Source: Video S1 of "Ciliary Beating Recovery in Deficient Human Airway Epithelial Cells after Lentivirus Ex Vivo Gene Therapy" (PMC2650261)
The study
The authors culture nasal airway epithelial cells from a patient with Primary Ciliary Dyskinesia who carries two different DNAI1 mutations (DNAI1 is an intermediate chain of the outer dynein arm, part of the ciliary motor). They add genes with a SIV-based lentiviral vector and examine the cilia by video and electron microscopy.

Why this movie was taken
It shows the control treatment, patient cells given the vector carrying eGFP instead of DNAI1. Cells were infected the day after biopsy, de-differentiated on collagen, then re-grown in suspension as ciliated vesicles. Single greyscale transmitted-light panel; no fluorescence is displayed, so GFP cannot be seen. Recorded at 500 frames per second, 201 frames, so 2 ms apart and about 400 ms in total. No clock or scale bar is printed; the paper gives cilia length as about 6 µm. Unsure: the exact culture day (the related figure is 31 days after collagen digestion) and which of two microscopes was used (×40 phase contrast or ×100 oil).

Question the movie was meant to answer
Do the cilia of these control-treated cells move, and if so, how?

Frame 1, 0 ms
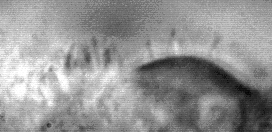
These are airway epithelial cells at the edge of a ciliated vesicle, with their apical membranes facing the medium. Multiciliated cells normally carry a few hundred motile cilia each, built on a 9+2 axoneme. Outer and inner dynein arms slide neighbouring doublet microtubules, and the axoneme converts that sliding into bending. Outer arms supply much of the power and set beat frequency. DNAI1 is an intermediate chain needed to assemble those arms, so losing it typically leaves human cilia immotile or barely moving. Healthy airway cilia beat at roughly 10 Hz, about 100 ms per cycle, so this 400 ms recording would span about four beats. Because the vector delivers eGFP rather than DNAI1, it should leave the motor defect in place, and the movie tests whether infection and regrowth alone restore movement.

The cells have re-differentiated far enough to grow cilia: short, slender shafts project from the domed apical surface of one cell, and a denser group stands on its neighbours. Most shafts look fairly upright, with no obvious shared bend, but a single instant cannot separate a stationary cilium from one caught mid-stroke. The pale rounded body inside the domed cell may be a nucleus or vacuole.

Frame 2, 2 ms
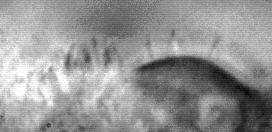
The cilia hold their positions over these 2 ms. The separate shafts on the domed cell keep the same bases, tips and tilt, and so does the denser group on its neighbours. The cell's apical edge is not tugged by beating cilia either; the faint differences inside it are no larger than image noise.

This is weak evidence for immotility. Two milliseconds is only about 2% of a normal 100 ms cycle. In a healthy effective stroke, a 6 µm cilium's tip would probably travel about half a micrometre in that time. If the longest shaft here is about 6 µm, the tips on the domed cell shift by less than about 0.05 µm, which is near the measurement noise, so a full-speed power stroke in these shafts is already unlikely. The stillness fits axonemes that lack working outer arms, as expected without DNAI1, but it does not exclude the slower recovery stroke, a pause, or slow beating driven by the remaining inner arms. Tens of milliseconds are needed to tell these apart.

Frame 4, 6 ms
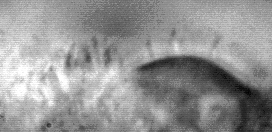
The cilia still show no bending: through 6 ms, the separate shafts on the domed cell keep their tilt and tip positions, and the cluster on the neighbouring cells keeps its spacing. The domed cell's apical edge also stays put, and the small changes in its cytoplasm remain within the noise.

The stillness now says a little more. At the earlier estimate of about half a micrometre per 2 ms, a cilium in a healthy effective stroke would have moved its tip roughly 1.5 µm since the start, tilting a 6 µm shaft by about 14°, which should be visible here. The clearly resolved cilia are therefore probably not in a normal power stroke. A rest between strokes, the slower recovery phase, or weak beating by inner arms could still look like this, particularly if neighbouring cilia share a phase. The result fits missing outer-arm force, but 6 ms is too short to establish immotility.

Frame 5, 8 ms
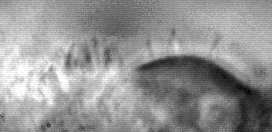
The cilia remain still from 6 to 8 ms. The separate shafts on the domed cell keep their tilt and tip positions, the denser group on the neighbouring cells keeps its spacing, and the apical edge has not shifted. The slight changes in how dark the tips look are no larger than image noise.

No doublet sliding is being converted into a visible bend, as expected if the axonemes lack working outer arms. At the earlier estimate, a normal power stroke would by now have carried a tip about 2 µm, so that phase is increasingly unlikely for the clearly resolved shafts. A shared rest is still possible, because only about 8% of a healthy cycle has passed, and slow inner-arm bending could still be too small to see.

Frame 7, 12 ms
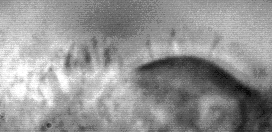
The cilia still produce no stroke from 8 to 12 ms. The shafts on the domed cell keep their bases and tilt, and the neighbouring group keeps its spacing. One tip may seem to sit slightly differently, but the cell edge, the pale body beneath it, the shafts and the neighbouring cells all shift together by about 0.1 µm. Such a rigid shift of the whole preparation is vibration, not bending, and no shaft moves beyond noise relative to its own cell.

At the earlier estimate, a power stroke would have carried a tip about 1 µm in these 4 ms and about 3 µm since the start, so the resolved cilia are very unlikely to be in one. This fits axonemes without working outer arms, in which any inner-arm force is probably too weak to bend the shaft visibly this quickly. Only about 12% of a healthy cycle has passed, so a pause or slow beating remains possible.

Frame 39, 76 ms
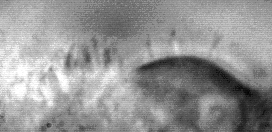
The cilia remain stalled. From 12 to 76 ms the shafts on the domed cell keep their bases and tilt throughout, their tips wandering by less than about 0.05 µm relative to the cell, and the neighbouring group keeps its arrangement. The only regular movement is the tiny shared vibration at about 82 Hz, which shifts cells and cilia together in step. It is several times too fast for airway cilia and bends nothing.

This argues more strongly against normal beating than the earlier notes could. At about 10 Hz, 64 ms is nearly two-thirds of a cycle, so a beating cilium should have swept several micrometres, and even a resting phase should have given way to a stroke. A shared rest is therefore now unlikely. The inner arms, if present, are probably not producing enough coordinated sliding to bend these axonemes visibly, although rare twitches or very slow, small bends remain possible. Regrowth with the eGFP vector has given these cells cilia, but so far no visible motility.

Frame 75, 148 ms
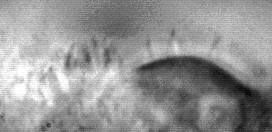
The cilia are still stalled at 148 ms, almost one and a half normal 100 ms cycles into the recording. Throughout the interval from 76 ms the separate shafts on the domed cell keep their bases and tilt, with tips wandering less than about 0.05 µm, and the neighbouring group keeps its arrangement. The apical edge moves only with the shared vibration.

No stroke hides between 76 and 148 ms. A 10 Hz beat would have covered about seven-tenths of a cycle here and a 15 Hz beat a whole one, so each resolved cilium should have swept out and back by now. Sustained beating at ordinary airway rates is therefore very unlikely, as expected if the outer arms are missing and any remaining inner arms cannot drive a visible bend alone. A slower beat, or a twitch still to come, is not yet excluded.

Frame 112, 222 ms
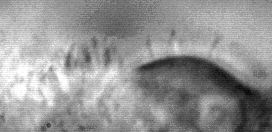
The resolved cilia remain stalled at 222 ms, just over two normal cycles in. From 148 ms on, the shafts on the domed cell and the neighbouring group keep their arrangement, and no tip strays more than about 0.05 µm from its place. One thing does move: a blurred patch about 3 µm wide, in the medium beside the far flank of the domed cell, drifts about 0.15 µm toward the cell surface.

That drift runs at about 2 µm per second, roughly a hundred times slower than a healthy power stroke. The patch is probably loosely held debris, mucus or out-of-focus cilia jostled by the medium; weak inner-arm activity in hidden cilia is possible but nothing here shows it.

The stillness of the resolved shafts also argues against slow, steady bending, which would have accumulated as tip displacement by now. The shafts are not visibly swayed by the medium either, suggesting no vigorously beating neighbour is driving strong flow past them. This fits axonemes lacking outer-arm force, though this movie cannot show the arms.

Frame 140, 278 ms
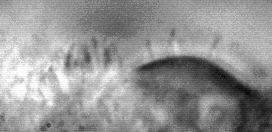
The resolved cilia remain stalled at 278 ms, nearly three normal cycles in. From 222 ms the shafts on the domed cell keep their bases and tilt, their tips wandering only about 0.05 µm, and the neighbouring group keeps its arrangement; no stroke or recovery appears. The blurred patch beside the domed cell's far flank reaches its closest approach at about 228 ms and then drifts back about 0.1 µm, away from the surface. Out and back at this slow, uneven pace looks more like passive jostling of something tethered than a ciliary stroke, although a stroke by out-of-focus cilia cannot be ruled out.

Stillness alone does not identify the cause. Missing outer arms are the likely one given the DNAI1 mutations, but ATP depletion or a dying cell could also stop cilia. The domed cell's smooth, intact edge argues against gross damage only. The comparison that bears on this is Video S2, in which DNAI1-mutated cells given DNAI1 beat at about 7.5 to 8 Hz; it supports a motor defect, though it is one recording of other cells.

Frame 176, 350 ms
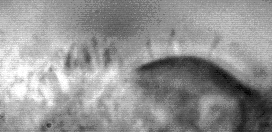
The resolved cilia remain stalled at 350 ms, about three and a half normal cycles in. From 278 ms the shafts on the domed cell keep their bases and tilt to within about 0.06 µm at the tips, and the neighbouring group keeps its arrangement. The cell edge and the pale body inside stay put apart from the shared vibration. The blurred patch beside the far flank keeps wandering, about another 0.1 µm away from the cell surface overall, and has not repeated a regular cycle.

This speaks mainly against sluggish residual beating. In other patients with isolated outer-arm defects, some cilia still show a slow, short, stiff flicker, while many are virtually immotile (PMC3562218). At 3 Hz the recording now spans a full cycle, and even a tip swing of a few tenths of a micrometre should have shown on the resolved shafts. Any residual activity in them is therefore probably rarer, slower or smaller than that. The result fits eGFP leaving the outer-arm defect uncorrected.

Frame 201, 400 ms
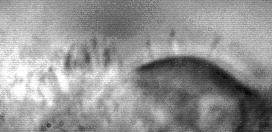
The resolved cilia end the recording as they began it, upright and stalled, about four normal cycles in. From 350 to 400 ms the shafts on the domed cell keep their bases and tilt, with tips wandering no more than about 0.05 µm, the neighbouring group keeps its arrangement, and the apical edge is not tugged. The blurred patch beside the far flank moves only slightly.

With no stroke in any interval, sustained beating of these shafts at ordinary airway rates is excluded, and so is a brief twitch much larger than about 0.1 µm lasting 20 ms or so on the best-resolved tip. A 2 Hz beat would have covered most of a cycle. That leaves very slow or very small bends, events rarer than this recording can catch, and cilia out of focus.

The control cells therefore regrew cilia that show no visible motility, as expected if eGFP leaves outer-arm assembly uncorrected. Only a few cilia are resolved here, so other cells and electron microscopy of the arms are needed to establish the cause.

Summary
These patient airway cells regrew cilia that show no visible beating. Normally, outer and inner dynein arms slide neighbouring doublet microtubules and the axoneme turns that sliding into bending; DNAI1 is needed to assemble the outer arms, and eGFP cannot replace it. At 0 ms, slender shafts stand on the domed cell and a denser group stands on its neighbours. By 8 ms a normal power stroke would have carried a tip about 2 µm, yet the shafts keep their bases and tilt. Followed through every frame to 400 ms, about four cycles of a healthy 10 Hz beat, the resolved tips wander by less than about 0.1 µm relative to their cell (taking the longest shaft as 6 µm). The whole preparation vibrates together by less than 0.1 µm at about 82 Hz, which explains the regular flicker at the cell edge in the kymograph; Video S2 shows the same vibration, so it is not cellular. Only a blurred patch beside the domed cell's far flank moves noticeably by itself, slowly and irregularly. Probably the axonemes lack outer-arm force and any inner arms cannot bend them visibly alone.

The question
The resolved cilia of these control-treated cells do not visibly move: no stroke, recovery or travelling bend appears in any interval. The movie answers this clearly for sustained beating at ordinary airway rates, and for brief twitches well above about 0.1 µm on the best-resolved tip. By contrast, the cilia in Video S2, DNAI1-mutated cells given DNAI1, sweep back and forth at about 7.5 to 8 Hz and change visibly within 2 ms. The answer is only partial for complete immotility: smaller bends, beats much slower than 2 Hz, rare events and out-of-focus cilia would be missed. The cause is not shown, because the arms and GFP are invisible, few cilia are resolved, and each treatment is represented by one short recording.

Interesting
1. The blurred patch beside the domed cell's far flank drifts about 0.15 µm toward the surface between about 150 and 230 ms, then back. Loosely held debris or mucus jostled by the medium is most likely; out-of-focus cilia with weak inner-arm activity are possible. Confidence in the motion is good and in its identity low. Refocusing on it, and recording several seconds with and without ATP depletion, would separate these.

2. Two of the three tips on the domed cell sit about 0.02 to 0.03 µm from their starting place by the last 100 ms, while the cell edge does not drift and the third tip and neighbouring group show no clear shift. This could be passive sway, slight defocus or very weak inner-arm bending. The shift exceeds the noise but is tiny. Tracking tips relative to their bases for several seconds would test it.

3. The domed cell shows only a few shafts, while its neighbours carry a denser group. This could mean incomplete ciliogenesis, though focus and surface curvature may explain it. The outer two shafts lean apart roughly as the dome's curvature predicts, so their splay is not evidence of misaligned basal bodies. Staining for acetylated tubulin and centrin, in eGFP- and DNAI1-treated cells, would test ciliogenesis; electron microscopy of basal feet would test alignment.

